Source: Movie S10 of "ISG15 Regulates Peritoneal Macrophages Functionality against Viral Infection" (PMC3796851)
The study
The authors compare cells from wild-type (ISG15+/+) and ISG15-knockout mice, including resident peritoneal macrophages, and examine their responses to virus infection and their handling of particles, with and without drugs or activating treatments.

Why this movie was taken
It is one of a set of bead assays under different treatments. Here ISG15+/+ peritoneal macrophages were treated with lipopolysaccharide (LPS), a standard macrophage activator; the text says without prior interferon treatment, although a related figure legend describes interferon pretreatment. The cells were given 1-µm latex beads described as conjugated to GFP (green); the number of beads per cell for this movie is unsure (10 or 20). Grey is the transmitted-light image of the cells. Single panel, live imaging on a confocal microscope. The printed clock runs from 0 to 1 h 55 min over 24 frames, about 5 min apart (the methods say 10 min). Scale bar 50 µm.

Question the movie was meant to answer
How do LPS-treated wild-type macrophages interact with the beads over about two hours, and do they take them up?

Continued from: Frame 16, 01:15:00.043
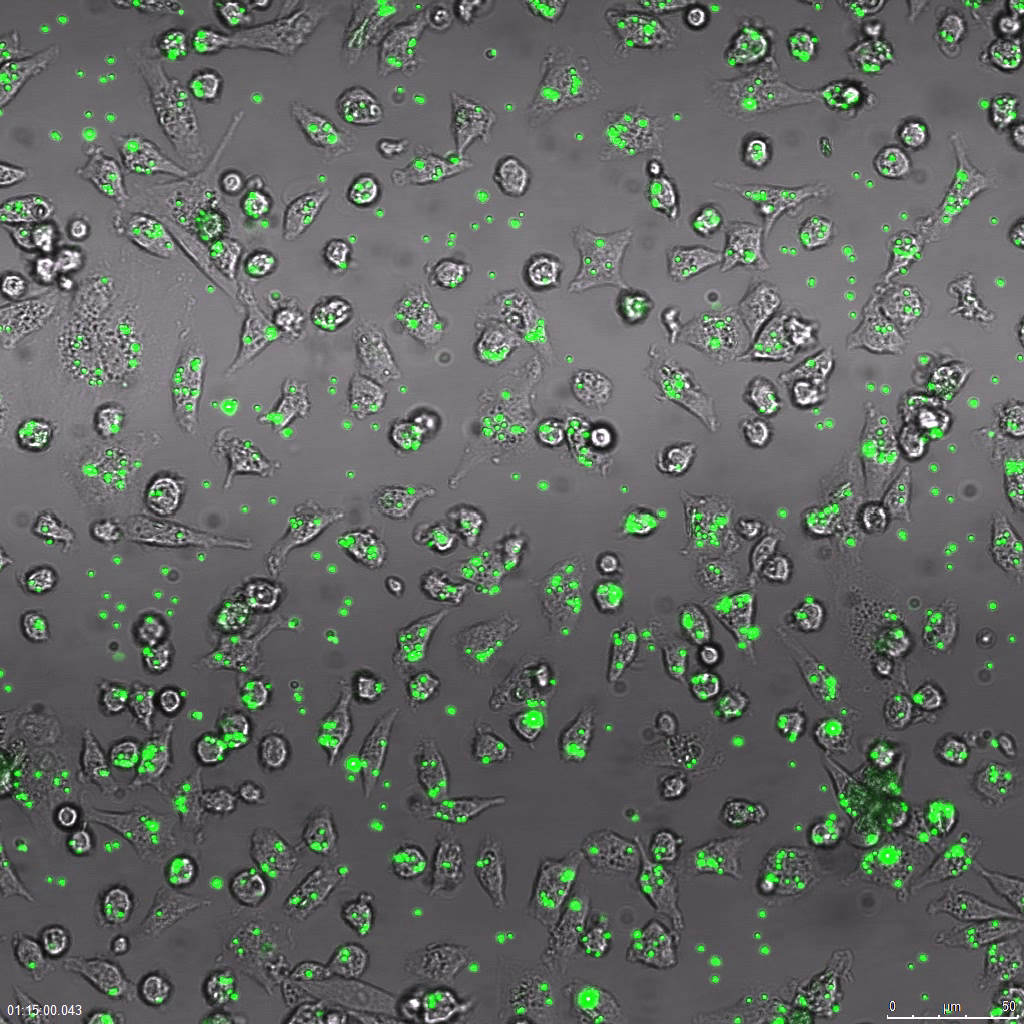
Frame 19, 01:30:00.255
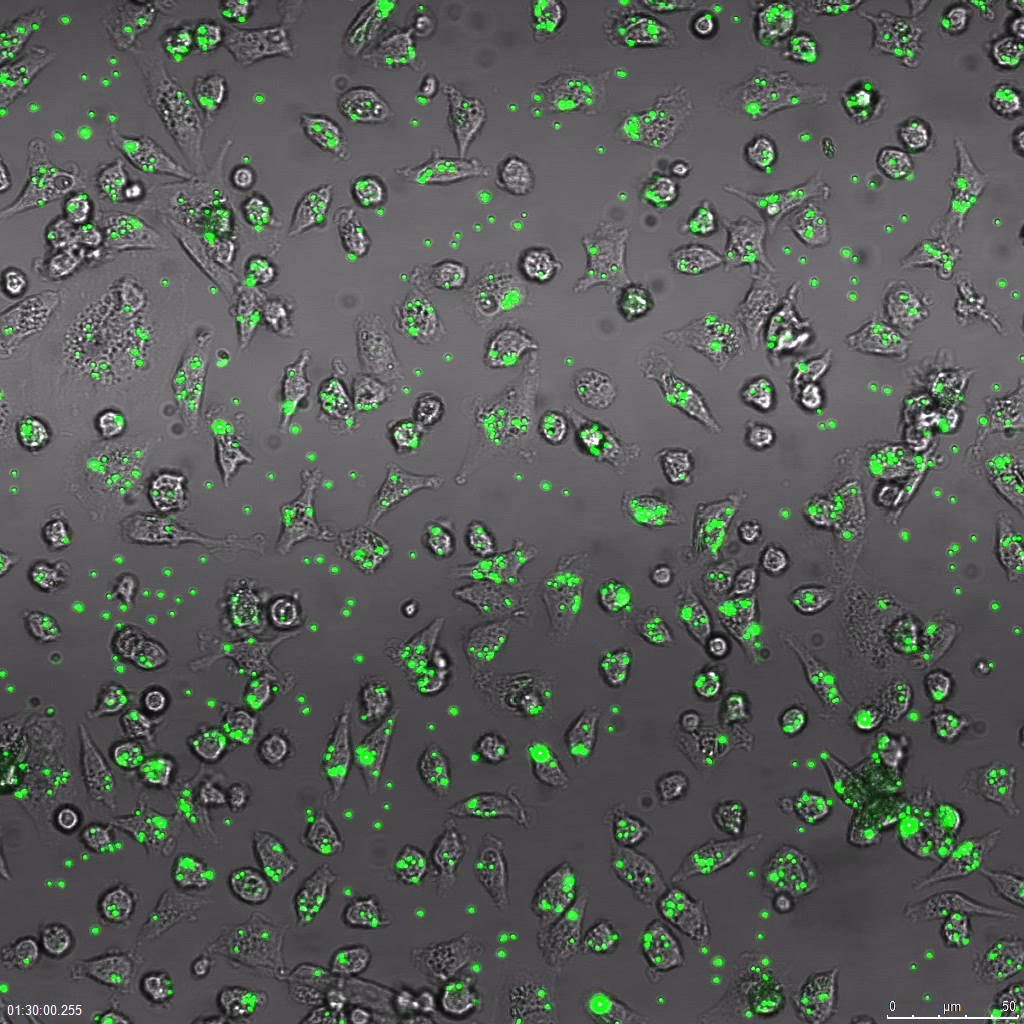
Macrophages are turning contact into firmer capture, and large cargo now travels with crawling cells. The large bright bead or aggregate that lay against an elongated macrophage at 75 min shifts onto that cell within five minutes and stays there. Below the centre, a spread, vesicle-rich macrophage broadens toward a free bead, which overlies its margin by 90 min. Both fit actin-driven extension around or beneath the target, with rearward flow perhaps drawing it in, though small bead movements could have helped.

Three heavily loaded macrophages each move roughly 15 µm, most of it after the first five minutes. One changes from rounded to elongated, its body extending ahead while the large bead stays at the opposite end, as expected if cargo sits near the rear of a polarized cell. Another packs against its loaded neighbour beside the clump. Strong retention during such polarization favours uptake, but firm surface binding would look the same. Many beads beyond cellular reach remain free, so collection is still incomplete.

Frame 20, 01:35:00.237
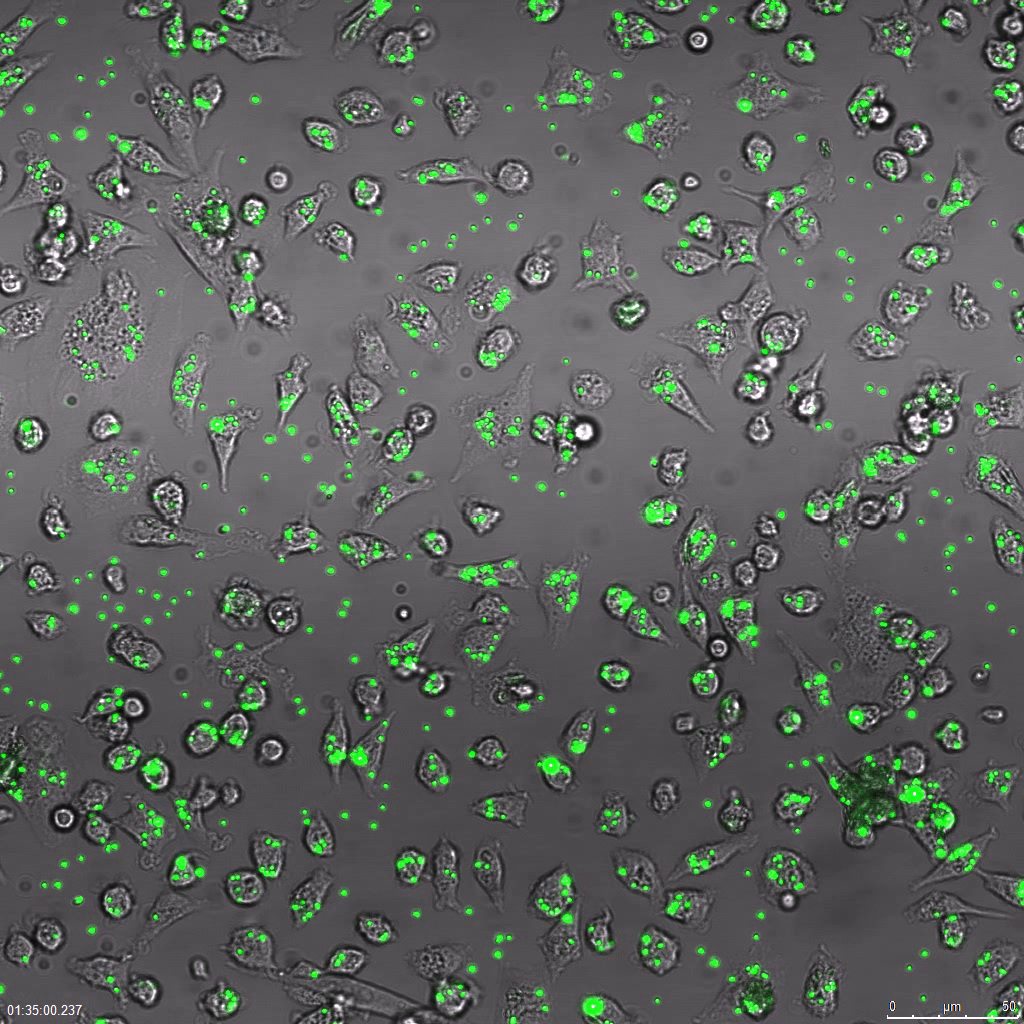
The macrophages keep remodelling without visibly losing their cargo, mostly by retracting. The cell that had elongated away from its large bright bead or aggregate shortens again, drawing body and bead closer, yet the bead still sits at one edge. This fits a tether shortened by myosin contraction and does not show delivery to the cell centre. Elsewhere, a branched macrophage rounds up with its beads, and a bead-laden cell stretches into a spindle touching its loaded neighbour.

Beside the dim granular clump, a large bright bead moves roughly 12 µm along the clump's flank while its companion barely shifts, so the loaded cells there are probably moving separately. It is the bulky load first captured near the lower edge at 35 min, still with its carrier.

Near the centre, a loaded elongated macrophage contracts into a narrow, irregular beaded form, and the bright round body that overlapped it at 90 min now sits at its side. That round body has been in the field as a separate, refractile object since the start and has bordered this macrophage for much of the past hour, so it is not a fragment of it; it may be a loosely attached or dying cell. Many free beads stay uncollected, and internalization remains unproven.

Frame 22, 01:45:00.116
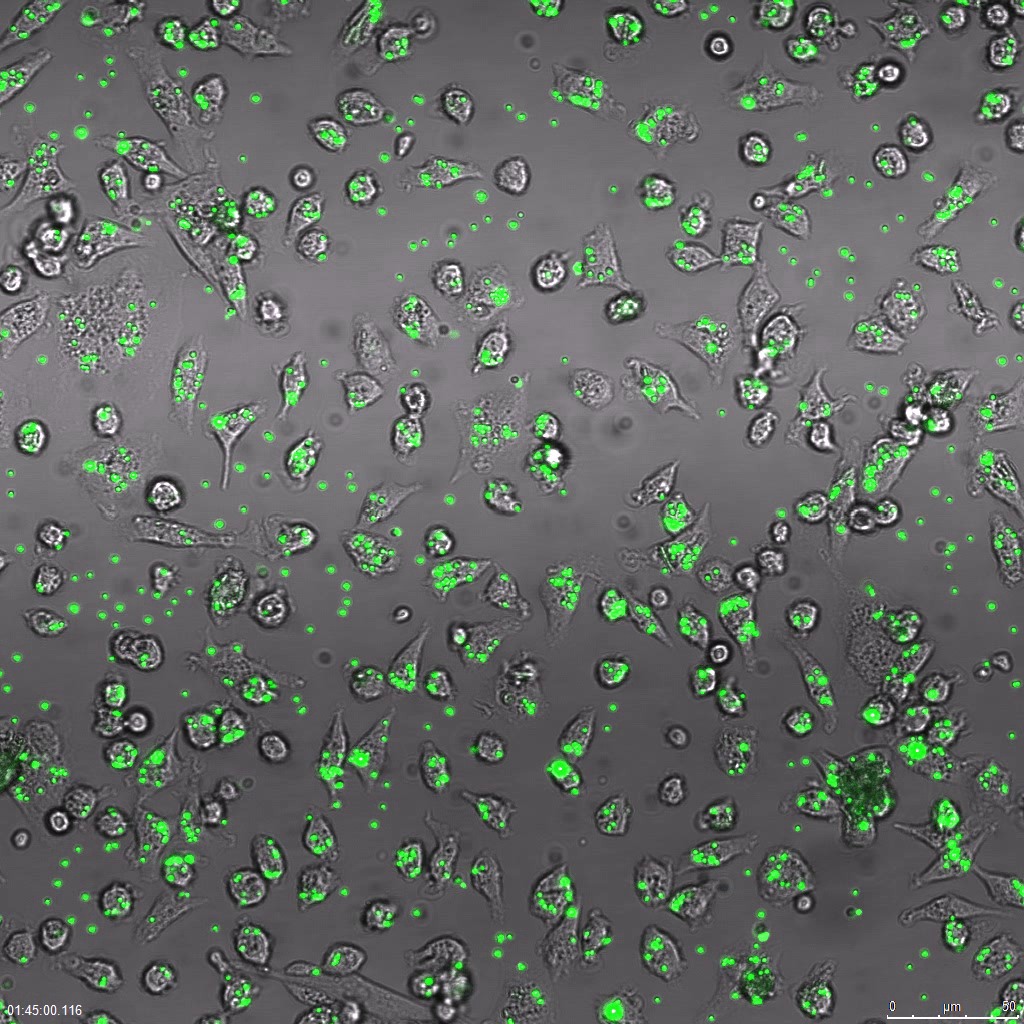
Macrophages are turning collisions into tight contacts while staying mobile, with cargo carried through each shape change. Near the centre, the irregular beaded form fans out beneath the bright round body by 100 min, then contracts around or beneath it by 105 min, the pair having shifted roughly 15 µm. Moving together through these shape changes means the macrophage has probably bound the round body, perhaps a dying cell, but efferocytosis is not shown.

To its right, a rounded cell stretches out against a compact, heavily loaded neighbour. A second loaded cell broadens and moves about 10 µm toward them, leaving three in contact with their beads still segregated, so nothing indicates cargo exchange.

Along the dim granular clump, the large bright bead travels a further 17 µm at a steady pace while its companion barely moves, supporting independent carrier cells. Many isolated beads stay uncollected, and internalization remains unproven.

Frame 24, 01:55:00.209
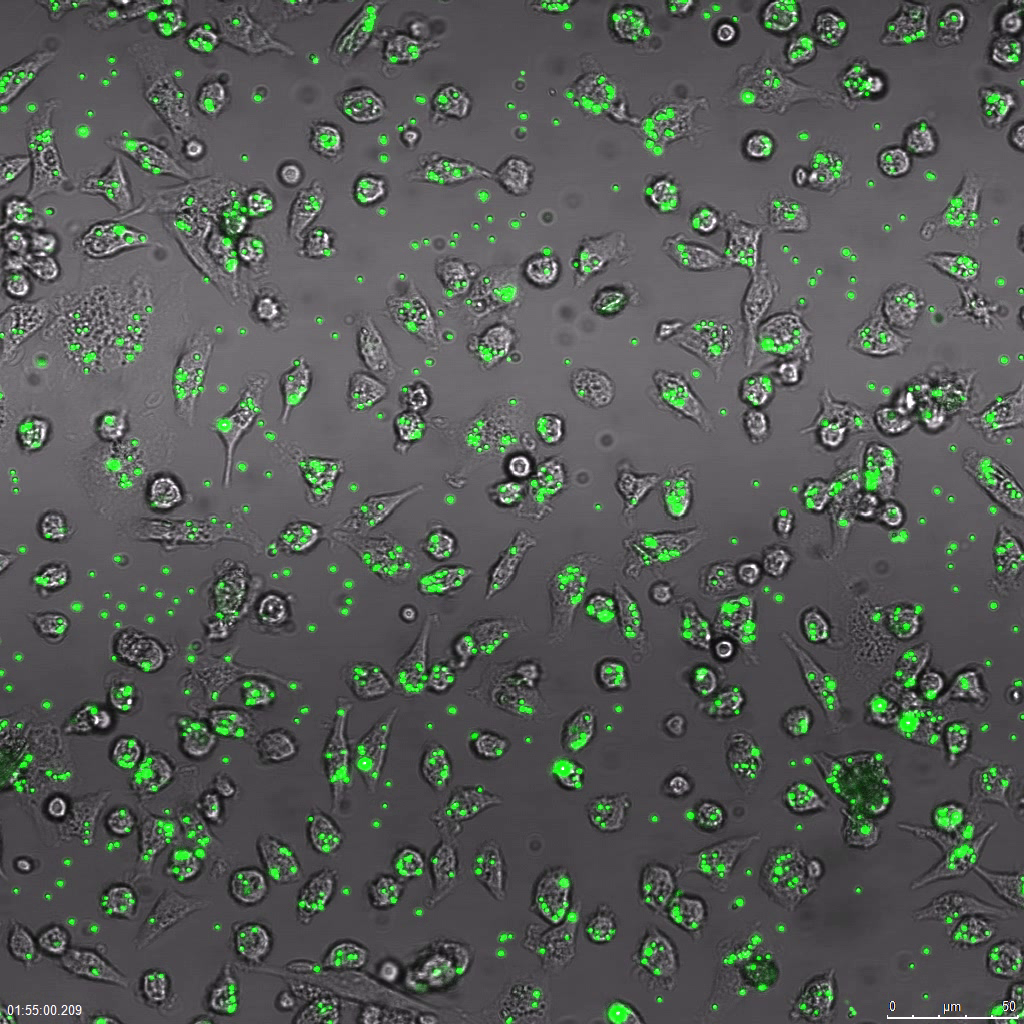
The contacts of the last interval prove reversible, and the macrophages separate with their cargo. Near the centre, the beaded cell stays compact with the bright round body until 110 min, then spreads again. The round body now sits intact between it and a second loaded cell, which weakens the case for efferocytosis. To its right, the three touching cells part, each keeping its beads, so they show transient adhesion without visible exchange. The large bright bead leaves the clump's flank, moving another 11 µm or so: the gap to its former companion widens from about 27 to 40 µm as it closes to about 13 µm on another macrophage carrying a large bead. The clump's dim signal persists.

A small free bead group appears beside loaded cells on the right. It probably settled from the medium, as a blurred, out-of-focus bead signal elsewhere at 110 min suggests, but shedding is possible.

Over two hours, these LPS-treated macrophages firmly capture and carry beads while staying motile, though many beads remain free. Phagocytosis is the likely explanation, but this view never proves internalization, and without untreated cells the movie cannot isolate LPS's effect.

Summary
Macrophages capture particles through surface receptors, pull them along by actin-myosin remodelling and may enclose them in phagosomes. LPS acts through TLR4 to activate this system.

At 0 min many cells already carry beads, so the start of capture is missed. From 10 to 40 min, crawling cells take up contact with free beads; by 35–40 min large bright beads or aggregates lie over spread bodies. One bulky load, over its carrier by 35 min, is carried onward to the end, ending about 90 µm from its 40-min position: roughly 20 µm from 40 to 50 min, only 7 µm from 60 to 70 min, then faster again past the dim granular clump from 90 min. Between 70 and 115 min cells spread, round up, collide and separate with no clear shedding. A large bead that lay still for 80 min is displaced about 8 µm once a cell reaches it, by 90 min.

Many cells look more loaded at the end, but bead spots across the field also roughly double, from about 445 to 970, and free beads accumulate, so settling supplies beads throughout. Some may have landed directly on cells, so crawling is not the only route to capture.

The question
The movie answers partly. It clearly shows that LPS-treated wild-type macrophages bind beads, retain them and carry them. Beads draw in at 25 and 40 min, the bulky load travels from 40 to 115 min, and touching cells part with their own beads by 115 min. More beads lie over many cell bodies at 70, 90 and 115 min than at 0.

Uptake is likely but unproven, because surface-bound beads would behave the same way in one overlay plane. In other macrophages, disrupting actin left binding of bare latex beads intact while cutting internalization by about 90% (PMC2527561), so binding alone is not uptake. Beads remaining free at 115 min show that collection is incomplete. In the study's wortmannin movie, with interferon-treated cells, bead spots also accumulate steadily while cells barely move and beads stay scattered; a rising bead number alone therefore reports settling, whereas gathering and carriage here are cell work. The movie alone cannot assign any of this to LPS, interferon or ISG15, since it contains no comparison cells.

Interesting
First, one very broad, vesicle-rich cell stays in place from 0 to 115 min and gains beads mostly around its granular zone. Crowded vacuoles may block inward transport, or the beads may sit on its margin. The pattern is fairly clear, its cause uncertain. Outside-bead antibody staining, LAMP1 and nuclear labels would test this and show whether it is a fused cell.

Second, load is very uneven: a compact cell between the centre and the dim granular clump stays almost bead-free from 40 to 115 min while others nearby are crowded. Receptor level, activation state or local supply could explain this. I am confident of the unevenness, not the cause. Tracking bead encounters per cell, then staining scavenger receptors and viability, would separate these.

Third, dim granular signal is present from the start in the clump and in a separate spindle-shaped cell, and similar signal appears at the left edge by about 45 min and at the lower edge by 80 min. In a few cells it lies along rod-like inclusions. The clump's signal does not rise as beads accumulate, which argues for autofluorescent or reflective inclusions over GFP released from beads, though damaged cells remain possible. Confidence is low; bead-free controls, spectral imaging and a death dye would help.

